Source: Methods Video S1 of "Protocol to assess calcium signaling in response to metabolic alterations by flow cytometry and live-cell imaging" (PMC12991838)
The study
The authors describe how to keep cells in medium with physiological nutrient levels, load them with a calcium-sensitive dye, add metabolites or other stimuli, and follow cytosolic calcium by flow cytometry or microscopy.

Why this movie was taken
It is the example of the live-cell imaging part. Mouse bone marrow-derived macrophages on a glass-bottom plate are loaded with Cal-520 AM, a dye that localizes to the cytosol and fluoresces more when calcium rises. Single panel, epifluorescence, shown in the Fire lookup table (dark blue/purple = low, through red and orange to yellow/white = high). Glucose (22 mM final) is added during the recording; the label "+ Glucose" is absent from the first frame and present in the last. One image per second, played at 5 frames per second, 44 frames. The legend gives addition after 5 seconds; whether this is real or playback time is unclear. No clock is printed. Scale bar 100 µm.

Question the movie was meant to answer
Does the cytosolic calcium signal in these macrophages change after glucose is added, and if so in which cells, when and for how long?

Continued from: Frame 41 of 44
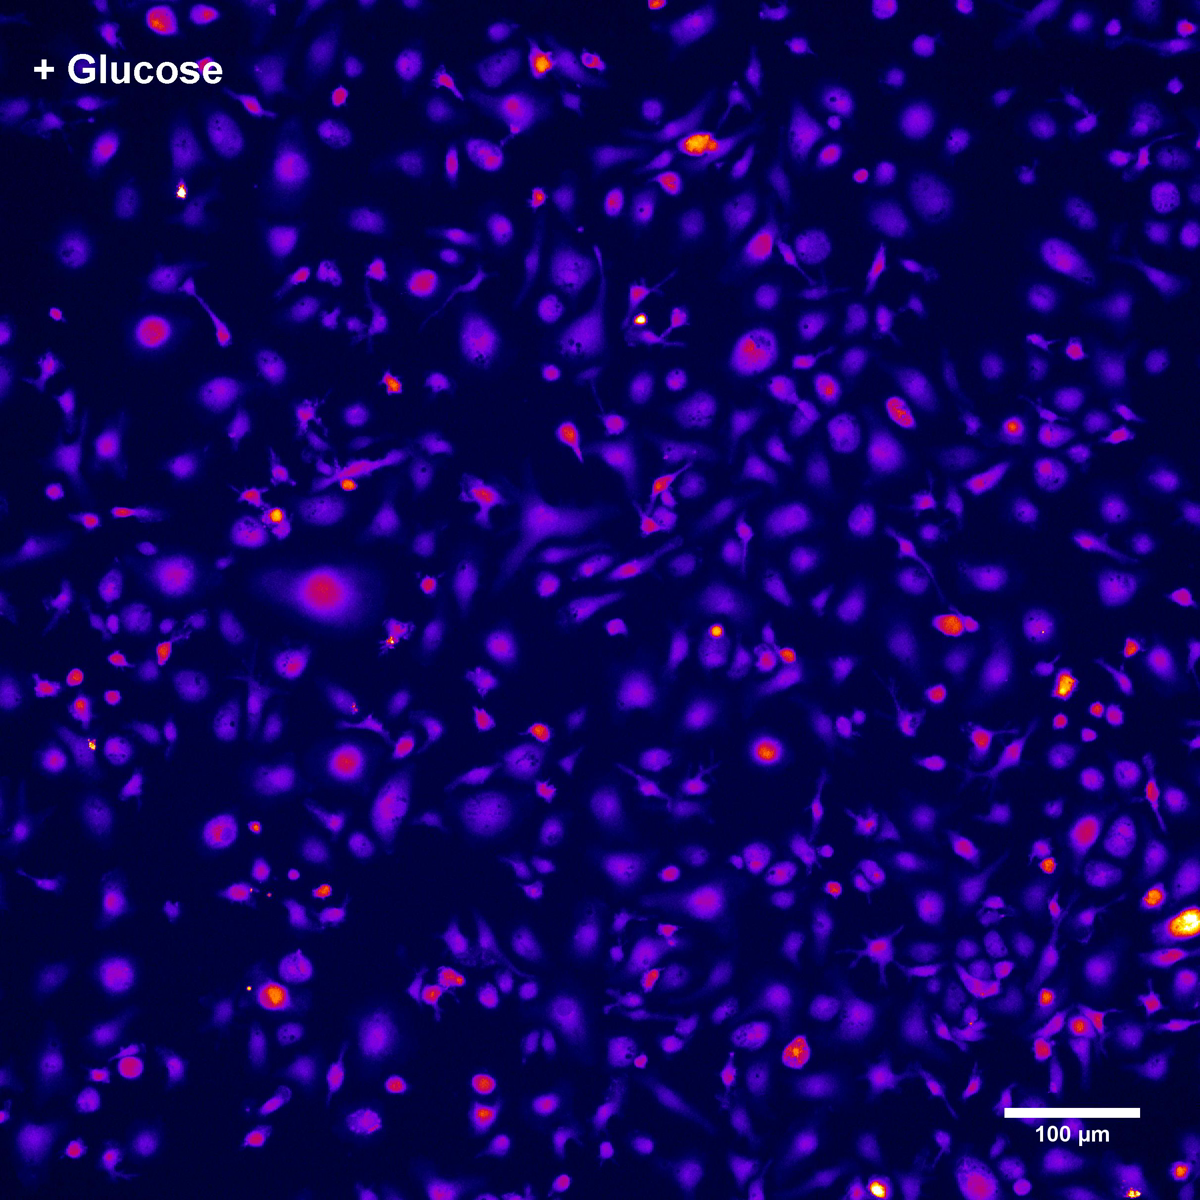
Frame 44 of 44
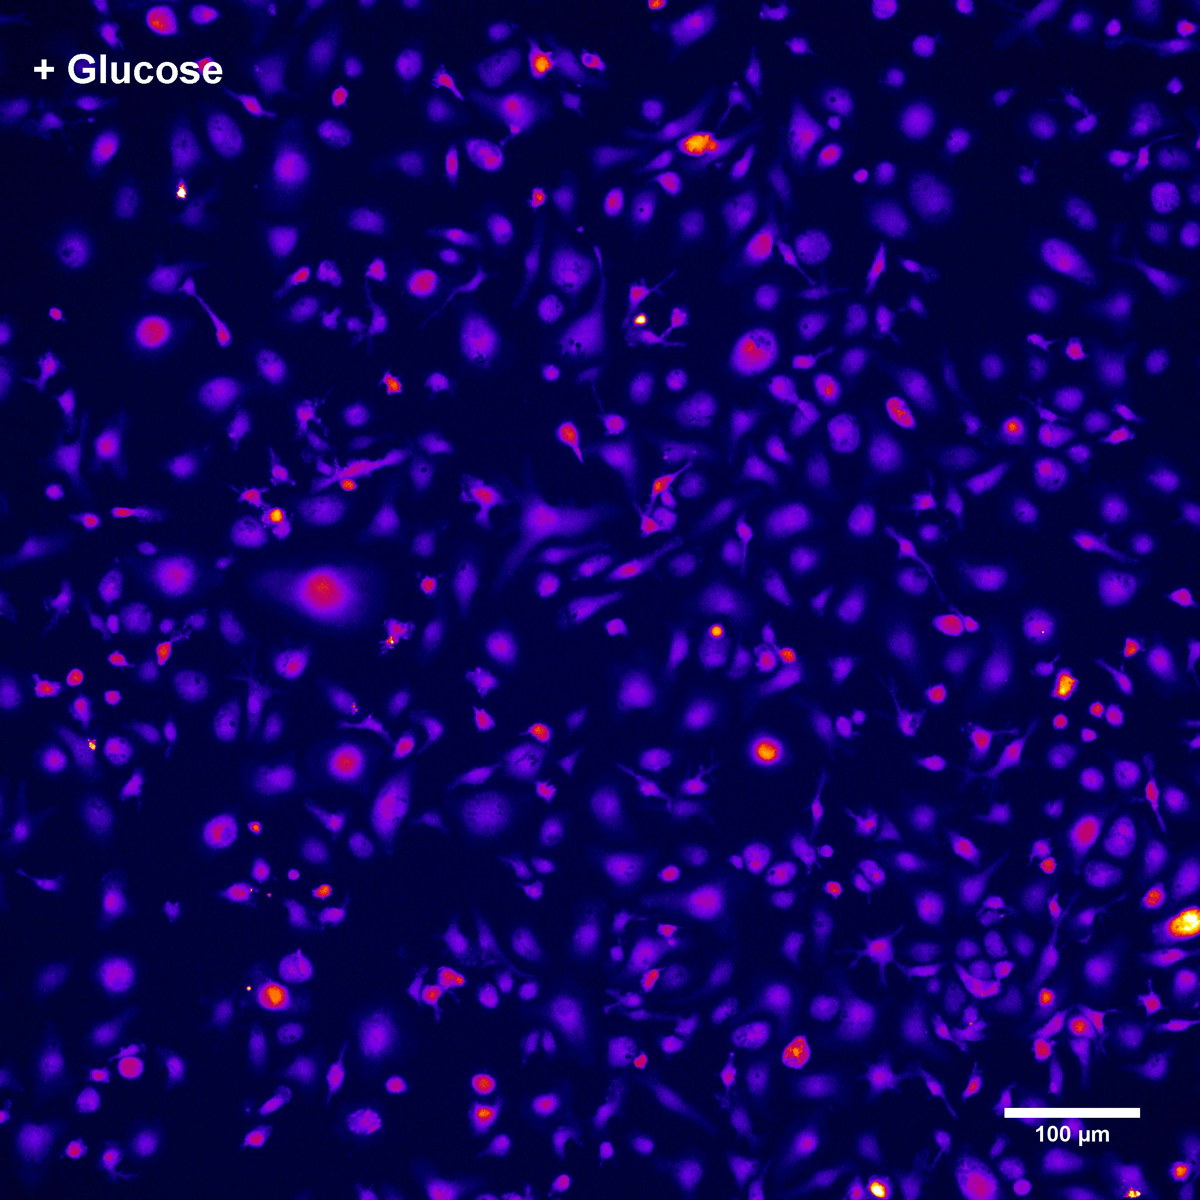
The macrophages end the recording, about 39 seconds after the label, still firing single-cell calcium pulses against a mostly steady population. The rounded cell right of the lower centre keeps climbing through frames 42 and 43 and is brightest in its centre at the end, so its peak and recovery are not captured. Gradual store release or sustained entry that outpaces the pumps would fit. Meanwhile, the larger cell of a touching pair further right loses much of its signal over three seconds while its small partner changes little. An oval cell in the upper centre also dims. Opposite trends in unmoving cells again point to cell-by-cell calcium control.

Across the movie, an uneven rise shared by about two cells in five began about two seconds after the label, peaked at four and was largely over by nine, followed by asynchronous pulses in roughly one cell in ten. That timing links the early rise to the addition. Earlier work makes glucose a credible trigger, because mannitol gave no such rise and blocking Tas1R3 signalling, phospholipase C or IP3 receptors reduced it (PMC12616019). Within this movie, a vehicle control and a longer baseline would still be needed.

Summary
Macrophages keep cytosolic calcium low by pumping it into the endoplasmic reticulum and out of the cell; opening store or plasma-membrane channels raises it within seconds. Cal-520 reports these changes but not the calcium source.

Before the glucose label (frame 5, about 4 s), the cells have mixed baselines, and at least two are already brightening. From frame 7, two seconds after the label, macrophages all over the field raise calcium, unevenly and without an ordered wave. The response peaks at frame 9, when about 40% of cells are more than 20% above their own baseline; most responders peak within frames 8–10. A large vacuole-bearing cell completes a roughly six-second pulse by frame 13, while a triangular cell peaks only at frame 13 and recovers more slowly. By frame 14 the typical cell is back at its pre-addition level, and it then drifts lower.

To frame 44, roughly one cell in ten fires independently, with pulses of a few to about ten seconds, and the vacuole-bearing cell pulses again near frames 36–37. Cells keep their shape and place, so these fluctuations mainly reflect calcium entering and leaving the cytosol, probably under each cell's own threshold.

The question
Yes for the change, not for its cause. Cytosolic calcium rises after the addition in about two of every five macrophages, starting at frames 6–7, peaking at frame 9 and largely over by frame 14, with a few late cells recovering to about frame 20. Large rounded, spread and vacuole-bearing cells respond most often; many small spiky or branched cells change little. Later pulses (frames 19–44) are asynchronous and may be spontaneous.

The movie alone does not show that glucose is the cause: fluid disturbance or released ATP could act as fast, and frames 1–4 are too short a baseline. Separate work on these cells supports glucose: it raised cytosolic calcium at once, mannitol and pyruvate did not, non-metabolizable 2-deoxyglucose did, and the response needed Tas1R3, phospholipase C and IP3 receptors (PMC12616019). In the paper's ionomycin movie, about two dozen macrophages show no clear pulses during the first 22 seconds before the drug, too few to say whether the later pulses here are unusual. A vehicle addition and a longer baseline on the same plate are needed.

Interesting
1. Some macrophages respond more than once. The vacuole-bearing cell pulses at frames 8 and 36–37, the second time much more weakly; the branched cell near the left edge pulses at frames 9 and 29; and the rounded cell right of the lower centre peaks at frame 10, is dim at 29 and bright again at 44. This could reflect IP3-driven cycling from a partly refilled store. I am confident of the repeats, not the mechanism. Test with longer recordings, calcium-free medium and store depletion.

2. Most cells end dimmer than they began (frame 1 versus 44), the typical one by nearly 30%. A steady loss of about 0.4% per second, present before the addition and again at the end, suggests dye bleaching or leak accounts for much of it. Cells that responded end lower (about 35% down) than those that did not (about 21%), so a real fall in resting calcium may add to it, though responders are also larger. Test with a ratiometric indicator, varied light exposure and a vehicle addition.

3. Responsiveness tracks cell size: about 70% of the largest quarter of cells rise by more than 20%, against about 16% of the smallest quarter. Large cells may carry more receptor or a fuller store, but small objects include rounded, damaged or fragmentary cells that may not be able to respond. Confidence in the difference is good, in its cause low. Test with a viability dye, a final ionomycin addition and Tas1R3 staining.

